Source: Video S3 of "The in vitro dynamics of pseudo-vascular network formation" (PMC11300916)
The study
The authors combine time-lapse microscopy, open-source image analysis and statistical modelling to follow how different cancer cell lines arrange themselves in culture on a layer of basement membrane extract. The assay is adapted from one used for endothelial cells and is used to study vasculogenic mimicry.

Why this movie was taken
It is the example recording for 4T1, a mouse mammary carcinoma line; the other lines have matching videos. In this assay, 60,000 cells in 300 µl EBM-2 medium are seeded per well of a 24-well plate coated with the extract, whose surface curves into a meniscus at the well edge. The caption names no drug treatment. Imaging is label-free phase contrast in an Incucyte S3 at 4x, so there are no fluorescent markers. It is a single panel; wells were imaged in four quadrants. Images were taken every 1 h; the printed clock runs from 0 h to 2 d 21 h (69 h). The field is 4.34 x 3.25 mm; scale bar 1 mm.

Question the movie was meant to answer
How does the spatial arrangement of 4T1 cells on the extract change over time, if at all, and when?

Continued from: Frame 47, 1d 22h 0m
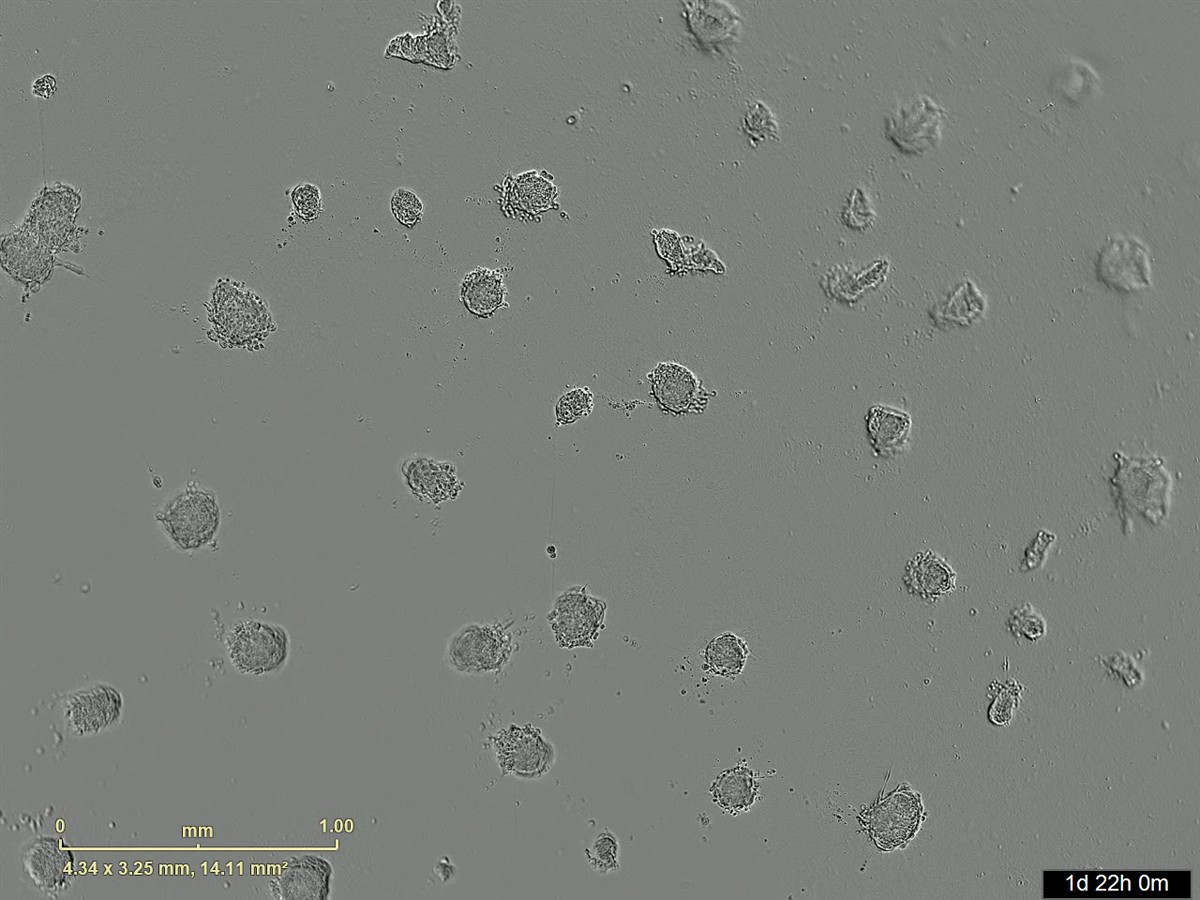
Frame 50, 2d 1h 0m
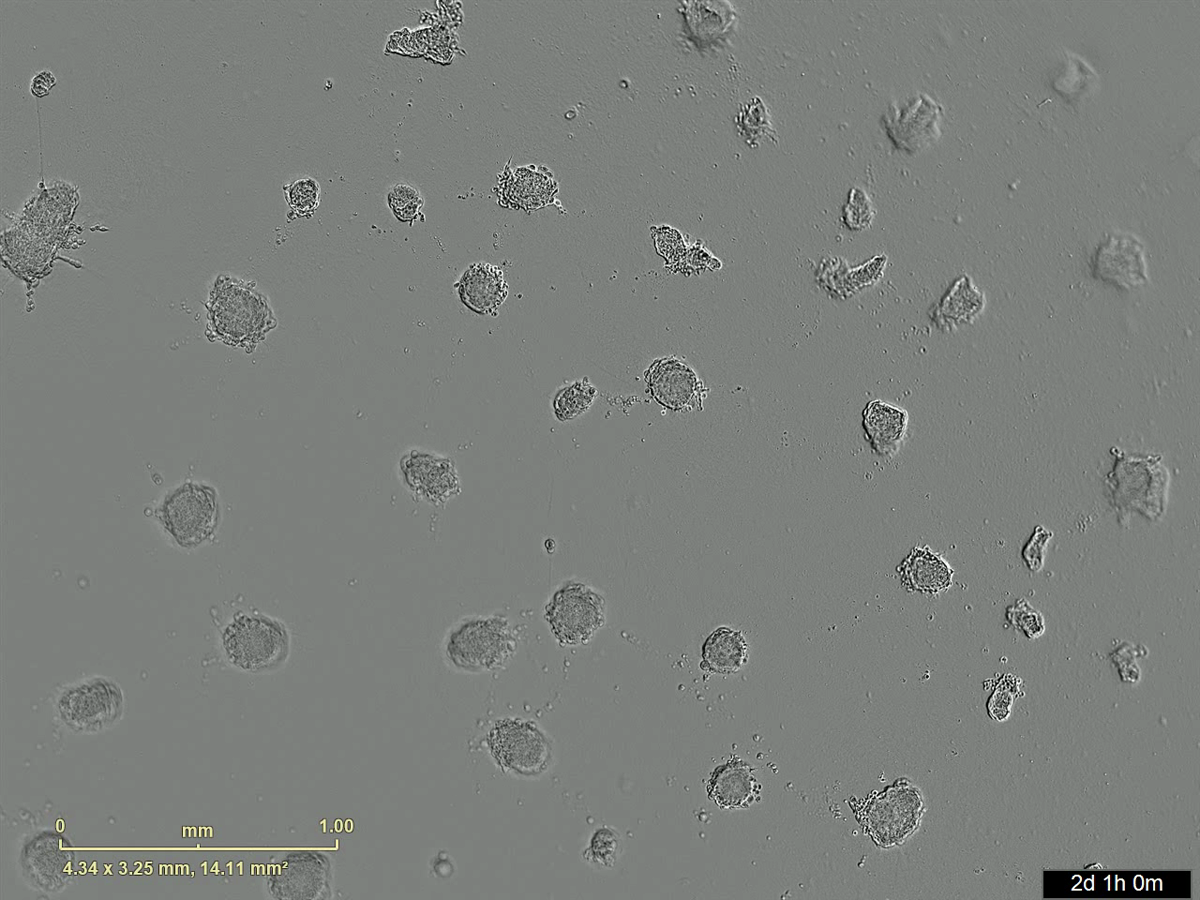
The 4T1 cells keep their pattern of separate islands, and the remaining activity is at the islands' edges. The lower right island still bore its fine straight spikes at 1d 23h, then lost them over the next two hours. The thin spike above a small neighbouring island also disappeared, leaving a small rounded body in its place. These were therefore short-lived probes or attachments, probably actin-based or strained matrix, and they did not start a new cord.

The left-edge pair stays active. An older straight process on its flank persists, and beside it a new row of small rounded bodies now reaches outward; a similar beaded row hangs from its lower end. Beads strung in line look more like cells or fragments left along a line of strained matrix than like a growing cord, but local invasion, surface spreading and shedding cannot be separated in this view. The fused upper mass remains two-lobed, so its fusion is incomplete.

The fine lines still hold their small bodies in place, and no islands newly joined. The smoother interior islands partly reflect defocus, so I would not read this as further compaction.

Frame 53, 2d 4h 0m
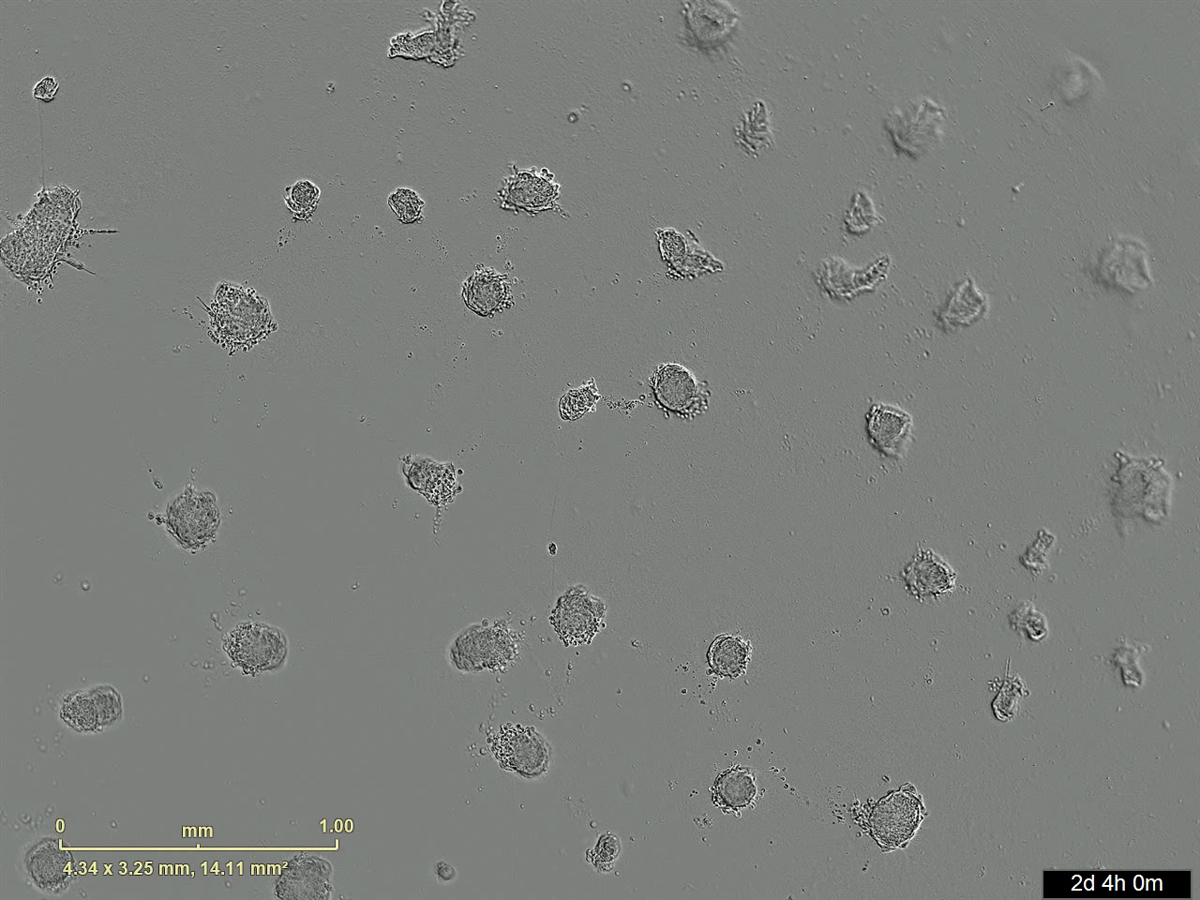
The 4T1 cells keep their pattern of separate islands, while cells at some edges still extend and withdraw processes. On the left-edge pair, the beaded row at the lower end shortened, leaving a blunter margin with loose granules. Meanwhile the beads on its flank drew out into a fine, straight line beside the older process, consistent with tension on processes or matrix. The small lower right island put up a new thin spike by 2d 2h, where its earlier one had been, and kept it, and the large island at upper left bears a longer fine spike, so cells still probe or pull the gel locally, without starting cords.

The two-lobed upper mass keeps its notch, with a few rounded cells lying in it, so cohesion and contractility have not yet brought its fusion to completion. The lower-left mass shows a slight waist between two halves. The island left of centre shows rounded bodies along its lower edge and a beaded tail; the faint beads were already present and sharper focus exaggerates the change. Shed cells, blebs or dying cells could all look like this.

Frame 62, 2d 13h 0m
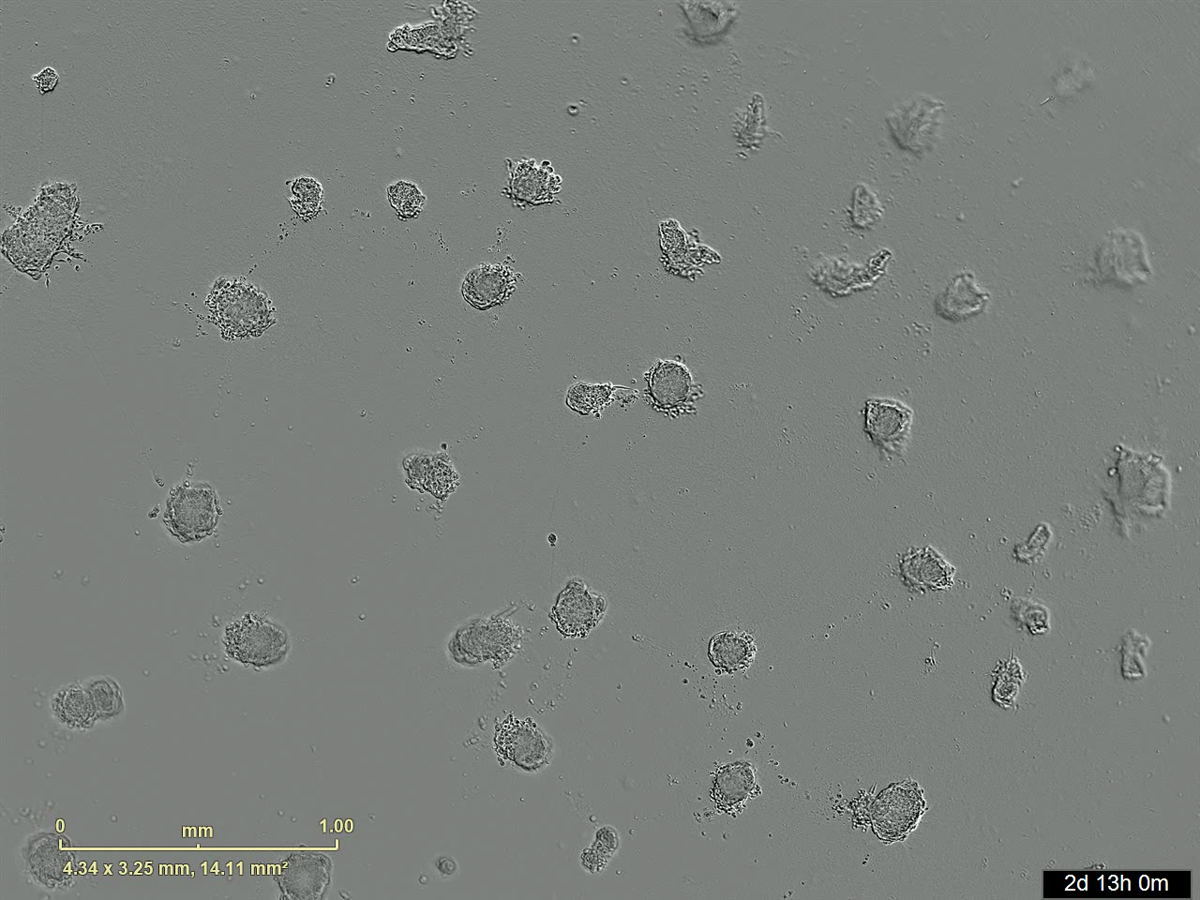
The 4T1 islands stay separate, and cells at their edges still make short-lived attempts to pull or reconnect. The clearest new contact is central: the small island next to the round one put out a short process by 2d 7h, and by 2d 9h it was a long, fine, straight one across a gap already strewn with granules. The pair's centres came about 70 µm closer over the interval. They were already creeping together at about 3 µm per hour before it, and the approach quickened to about 10 µm per hour once the process was out, so traction along it could help draw the pair together. They have not fused.

Elsewhere, probes differ in how long they last. The left-edge mass lost its straight lower process by 2d 11h, keeping a short ragged fringe and a shortened beaded line. The large lower right island raised a spike at 2d 6h that was gone an hour later, whereas its small neighbour still bears a thin spike. The beaded tail left of centre faded, its beads perhaps reabsorbed or detached.

The lower left mass, slightly waisted at 2d 4h, now shows two distinct round lobes. Incomplete coalescence followed by separate rounding, or uneven growth, could explain this, so fusion is not simply progressive. Focus may sharpen the notch.

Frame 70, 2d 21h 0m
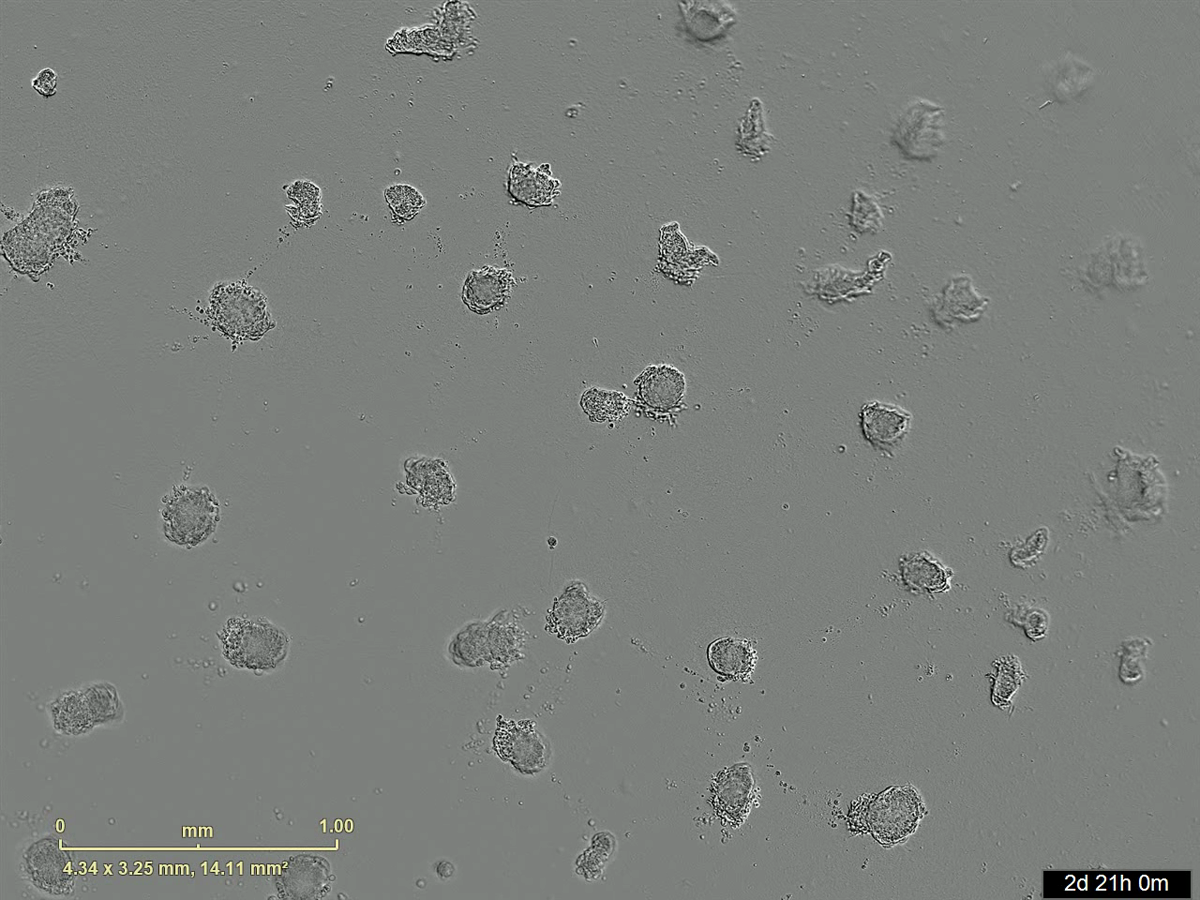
The 4T1 islands remain separate overall, but the central pair has drawn together until their edges meet. Their centres came about 90 µm closer and both islands moved, the small one farther, which suggests mutual pull rather than one migrating alone. The fine process between them shortened and was no longer distinct by about 2d 18h, while the gap kept closing. The small island may have reeled it in, or the granular cells and matrix in the gap may have carried the last pull. A clear notch remains, so this is contact, not yet fusion.

The lower-interior island keeps straight processes, now shorter, and shows a shallow waist between a smoother and a more granular half, while the lower-left pair keeps both lobes, so touching masses do not quickly become one. Small islands toward the well edge now cover clearly more area than early on the second day, whereas the large interior ones have stayed the same or shrunk slightly. The body on the central line stayed put.

Over 69 h, then, 4T1 built a network by about 4 h, broke it up from 5 h, and settled into islands during the second day. Cohesion and contractility probably outweighed matrix grip, so the endothelial-like pattern was only transient.

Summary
4T1 cells on basement membrane extract behave as a contest between grip on the matrix and pull within the group. Round, scattered cells at 0 h became spindle-shaped and formed chains by 1 h, then a largely continuous network of cords and nodes by 3–4 h. This is too fast for proliferation, so existing cells rearranged. The network coarsened as it formed and from 5 h its cords parted and their cells withdrew into nodes. In the well interior and centre, the largest connected piece held about 84% of the cell-covered area at 5 h, 45% at 6 h and 16% at 8 h. By 15 h mostly separate islands remained, with arms and hair-thin ties. Arms retracted and islands rounded through about 22 h, while a few close neighbours approached and fused into the second day. By 1d 22h the pattern was nearly stable, apart from brief probes, edge remodelling, slow enlargement of small islands toward the well edge and one central pair closing to contact by 2d 21h. Actomyosin traction probably built the network, and contractility with cadherin cohesion probably then collapsed it, but neither force nor adhesion was measured.

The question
The arrangement changes strongly, from dispersed cells to a transient network, then separate compact islands. Assembly takes 0–4 h (frames at 0, 1, 2 and 4 h), breakup starts at 5 h and is plain at 6–8 h, islands dominate by 15 h, and change slows markedly after about 1d 13h (compare 1d 22h with 2d 21h). The movie answers the descriptive question clearly for this field. It only partly gives exact timing: sampling is hourly, focus varies across the meniscus, and this is one quadrant without replicates. The matching recording of the related line 4T1-T assembles more slowly and still has cords at 23 h, so the timing differs between recordings; cell density also differs there. The movie does not show why the network fails, or whether its cords resemble vessels functionally.

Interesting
Fine lines spanned hundreds of micrometres and some outlasted the cords, with single cells sliding along or parked on them. They could be strained matrix fibres or long cell processes (moderately sure they are real, unsure of identity); 4T1 is known to make E-cadherin-anchored membrane tethers, described as 20 to more than 100 µm long (PMC5862898). Membrane labelling with fluorescent laminin or second-harmonic imaging of any fibrillar collagen, plus laser cutting, would separate these.

When the taut cord between two upper islands parted between 22 and 23 h, the islands, which had been approaching for hours, moved about 35 µm apart and then held their spacing. This looks like recoil and is the movie's best hint that ties carry tension (moderate confidence, one event). Laser cutting of such cords, with and without a myosin inhibitor, would test it.

Small islands toward the well edge spread or grew during the second and third days, mostly by about a quarter to two-thirds, while large interior islands did not. Division, flattening on the curved gel and focus could each contribute (moderate confidence in the change, unsure of cause). A proliferation marker and 3D imaging would separate them.

Several lower interior islands that looked single at 1d 22h had two lobes by 2d 21h, one of them already waisted by 2d 4h. This could be uneven growth, budding or remnants of incomplete fusion; focus may exaggerate it (low to moderate confidence). Mixing two cell labels and imaging in 3D would test this.

Granules gathered around islands late, some in rows extending outward from them. They may be dying cells, shed cells or material left along retracted ties (confident they are present, unsure of origin). Caspase and viability dyes, with membrane labelling, would distinguish these, and blocking apoptosis would show whether death contributes.

